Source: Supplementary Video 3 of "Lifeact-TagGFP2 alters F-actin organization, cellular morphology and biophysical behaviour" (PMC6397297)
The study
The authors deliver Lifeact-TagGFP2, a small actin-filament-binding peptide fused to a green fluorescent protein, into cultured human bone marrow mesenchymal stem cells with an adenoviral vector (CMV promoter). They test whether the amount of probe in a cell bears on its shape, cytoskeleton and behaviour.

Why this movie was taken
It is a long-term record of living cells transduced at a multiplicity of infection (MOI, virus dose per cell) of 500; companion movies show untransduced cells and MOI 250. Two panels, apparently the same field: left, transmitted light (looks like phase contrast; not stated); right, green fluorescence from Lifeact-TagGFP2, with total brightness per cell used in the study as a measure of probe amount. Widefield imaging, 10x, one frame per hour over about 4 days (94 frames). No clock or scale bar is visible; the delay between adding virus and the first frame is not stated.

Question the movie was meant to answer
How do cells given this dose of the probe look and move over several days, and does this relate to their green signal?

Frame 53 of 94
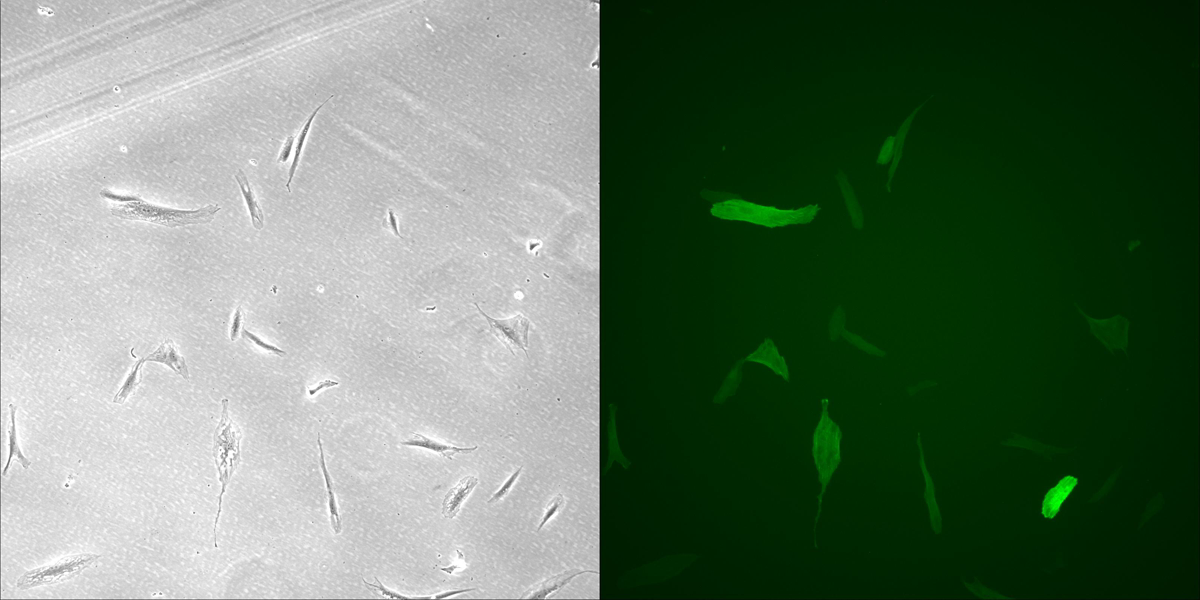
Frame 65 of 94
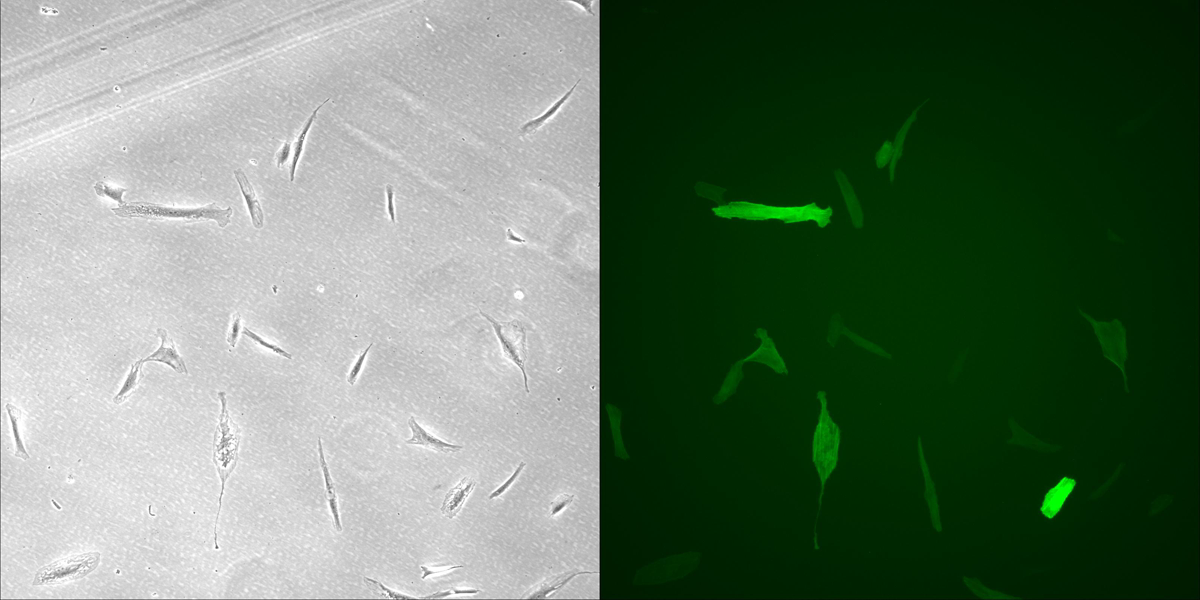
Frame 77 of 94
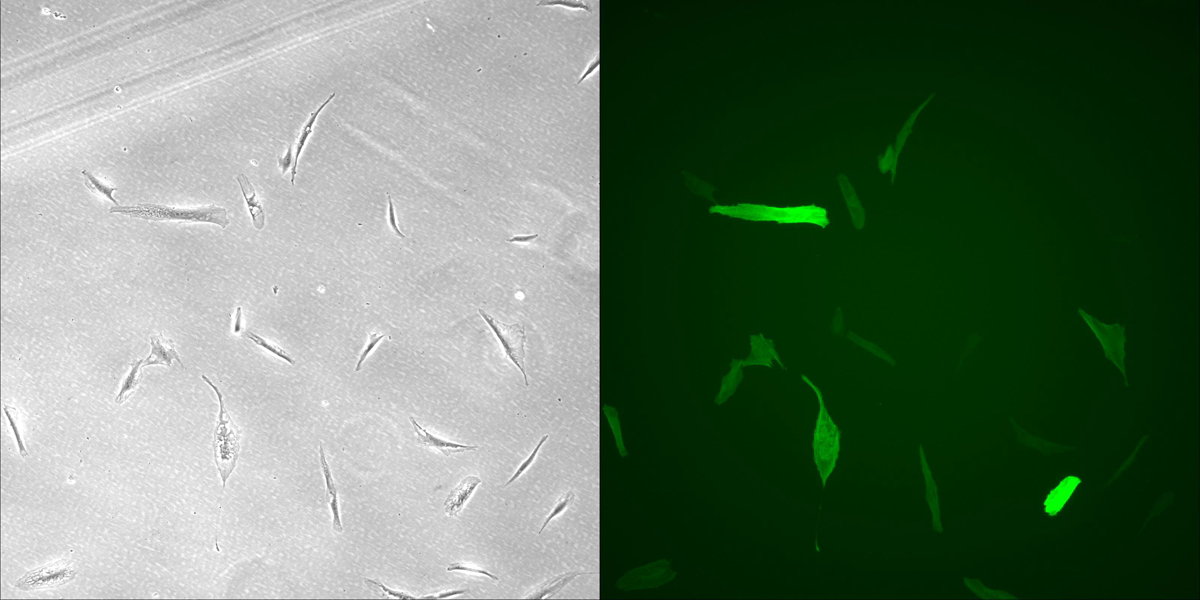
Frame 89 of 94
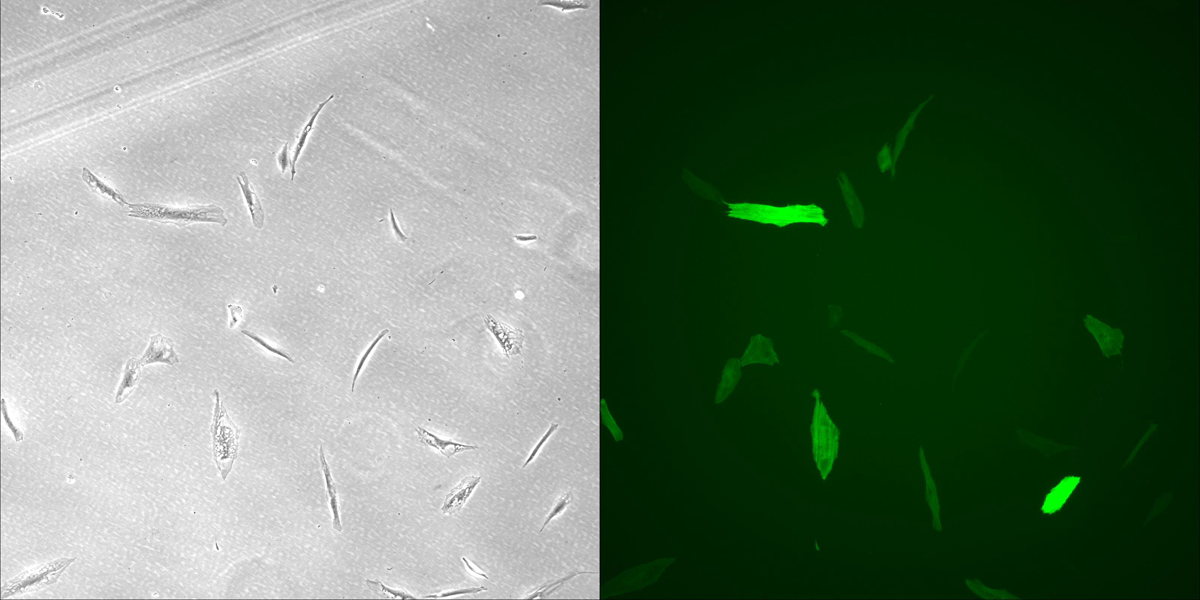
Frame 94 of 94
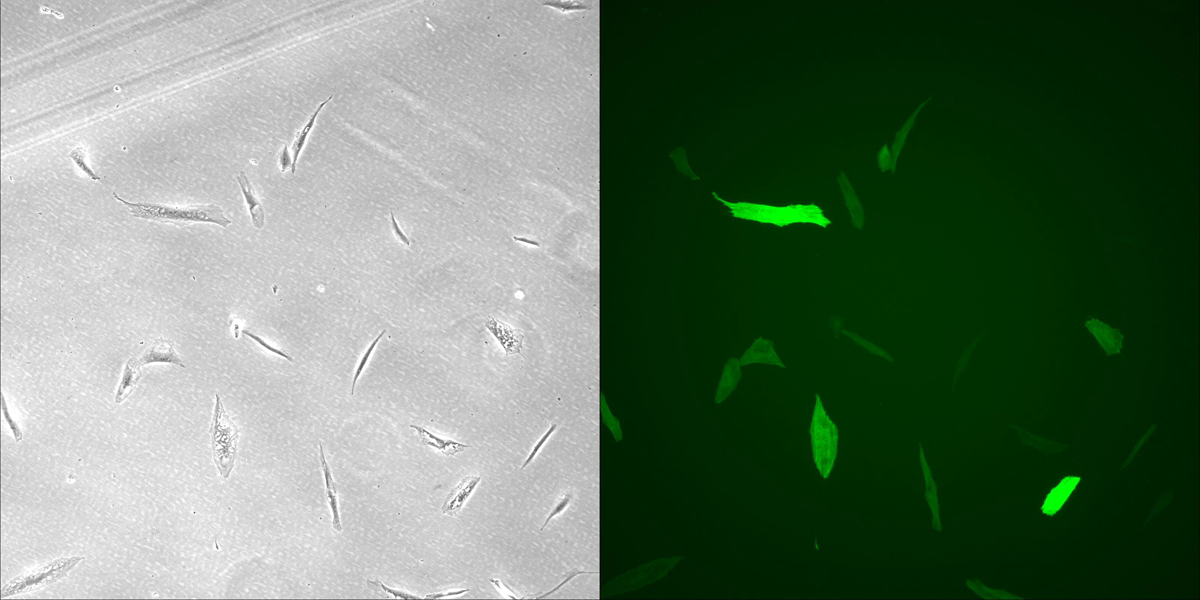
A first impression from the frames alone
Two labelled cells extend facing protrusions, hold them across a small gap for hours, then withdraw them at about the same time. The spindle's knob grows into a neck that bends toward the crescent. From about frame 70 the crescent opens a notch and sends out prongs on the side facing the neck tip. From about frames 77 to 83 the tips lie close together with little change in spacing. By frame 86 the neck is gone, and the crescent's prongs have shortened by about the same time. The notes describe each protrusion separately, not as a pair. Inference: this could be contact sensing through filopodia or a nanotube too thin or dim to see, followed by contact-type withdrawal. Coincidence is possible with one pair. Neither body relocates, so it would be an interaction between cells that otherwise stay put.

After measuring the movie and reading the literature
Facing cell arms: joint pull-back may be chance
In one pair of stem cells, one cell grew an arm toward a neighbour for many hours and then pulled it back as the neighbour's edge also shrank; the neighbour never reached out in return, no link between them is visible, and one pair cannot tell contact from chance.

Whether these two cells sensed each other cannot be settled: there is one pair, and no perturbation or faster imaging. What is seen is narrower than the first reader's account.

In the MOI 500 movie the spindle-shaped cell's upper neck lengthens from frame 64, bends toward the crescent-shaped neighbour, peaks near frame 81 and collapses over 84-86; green and phase agree. Sampled drift is under a pixel in the window and no frame repeats.

The partner does not reach out. Between frames 64 and 77 the neck gained 27 px while the crescent's facing corner, present since frame 26, lost about 5. Its prongs are what remained when a hole opened in that corner at 68-69. Spacing was not held: 15 to 29 and back to 18 px over 77-83. At the end the neck lost 22 px and the crescent 11; by frame 91 the crescent had regained 10, the neck under 6. No thread exceeds random background lines in the six frames tested, though one much fainter than the spindle's own tail would be missed.

Is the joint ending more than chance? Across tracked labelled pairs in both transduced movies, drops of 8 px or more had a partner drop within an hour in 4 of 15 cases for neighbours and 7 of 39 for distant cells. So proximity gives no clear excess, but counts are small and pairs share cells.

The evidence against my reading is this pair itself. All 4 of its neck drops of 4 px or more came with a crescent drop, against 1 of 20 in the other nine near pairs of the movie. Slow excursions also correlate (r = 0.30), and the crescent's final drop is its largest, a 5% chance match; more lenient thresholds give 17% and 39%. Hour-to-hour changes correlate no better than chance (r = 0.16, p = 0.26). The pair was picked after viewing, which weakens all of these.

An internal cause is plausible, by inference: the spindle's tail drained and broke by about 83-86, as its neck failed. Elsewhere, at least two movie 2 cells open notches without a long arm facing them, and in a tip-to-tip pair there only one partner clearly withdraws. Untransduced cells could be judged only by eye.

The source paper measures single cells; Figs 1, 2 and 7 and all supplement text show no pair analysis. The nearest opened study, PMC3773336, describes collapse at contact followed by repolarisation and separation, not seen here. Mostly independent edge turnover remains my preferred account, at 70%; imaging many pairs every 1-2 min with a membrane dye would decide.

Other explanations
1. Contact or near-contact sensing with joint withdrawal, about 20%. For: neck bends toward neighbour; 4 of 4 neck drops joint; detrended r = 0.30; largest crescent drop coincides with neck collapse. Against: visible tips never closer than about 15 px; about 7 h of close tips before withdrawal, whereas in the opened collision study protrusions collapse at contact; crescent re-extends within 5 h; neither body leaves; near pairs no clear excess over far pairs.
2. Invisible thread or nanotube, about 3%. For: not excludable at 10x. Against: nothing above random lines in 6 of 6 frames tested.
3. Shared disturbance (medium, focus, stage), about 4%. Against: whole-image changes at 84-86 ordinary, drift small, nearby cells keep their shape. The target outlier within an otherwise uncoupled movie also argues against a field-wide cause.
4. Segmentation or display artefact, about 3%. Against: seen in both channels.
Mechanical coupling through the substrate is not separable from 1.

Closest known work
Nearest opened: PMC3773336, contact inhibition of locomotion in neural crest: facing protrusions collapse at contact, a new one forms on the far side, cells separate. Same: facing protrusion then withdrawal. Differs: no visible contact here, tips close for hours, no repolarisation, cells stay.
Also opened: PMC6779744, human bone marrow MSCs migrate slowly without Lifeact. Same cell type and low displacement; no pair dynamics in the passages read.
Not opened, abstracts only: PMC3914813, lamellipodia appear and retract in all directions, often incessantly; PMC4398973, synchronous actin reorganisation in colliding haemocytes; PMC5180355 and PMC10711657, nanotubes and filopodia.
Left as new: nothing established; at most a single slow, stationary pair (1 of 1) whose coupling is unproven.

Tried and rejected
My first version called independence 75% likely and had no pair test; the test shows no near-pair excess but makes the target pair an outlier, so I lowered it and changed the interpretation from not supported to cannot tell. The circular-shift p-values of a check are not used (seam jumps inflate the null). Neck length by width fails when the tip ruffles (70, 74) or early in the record; projected reach used instead. First segmentation failed, corrected. Movie 2 spike was first taken as a no-neighbour control; phase shows an unlabelled partner at its tip. Small green excess in the gap at 81-83 does not exceed random lines. In a check the crescent is merged with its touching left neighbour and the axis differs slightly from a check.

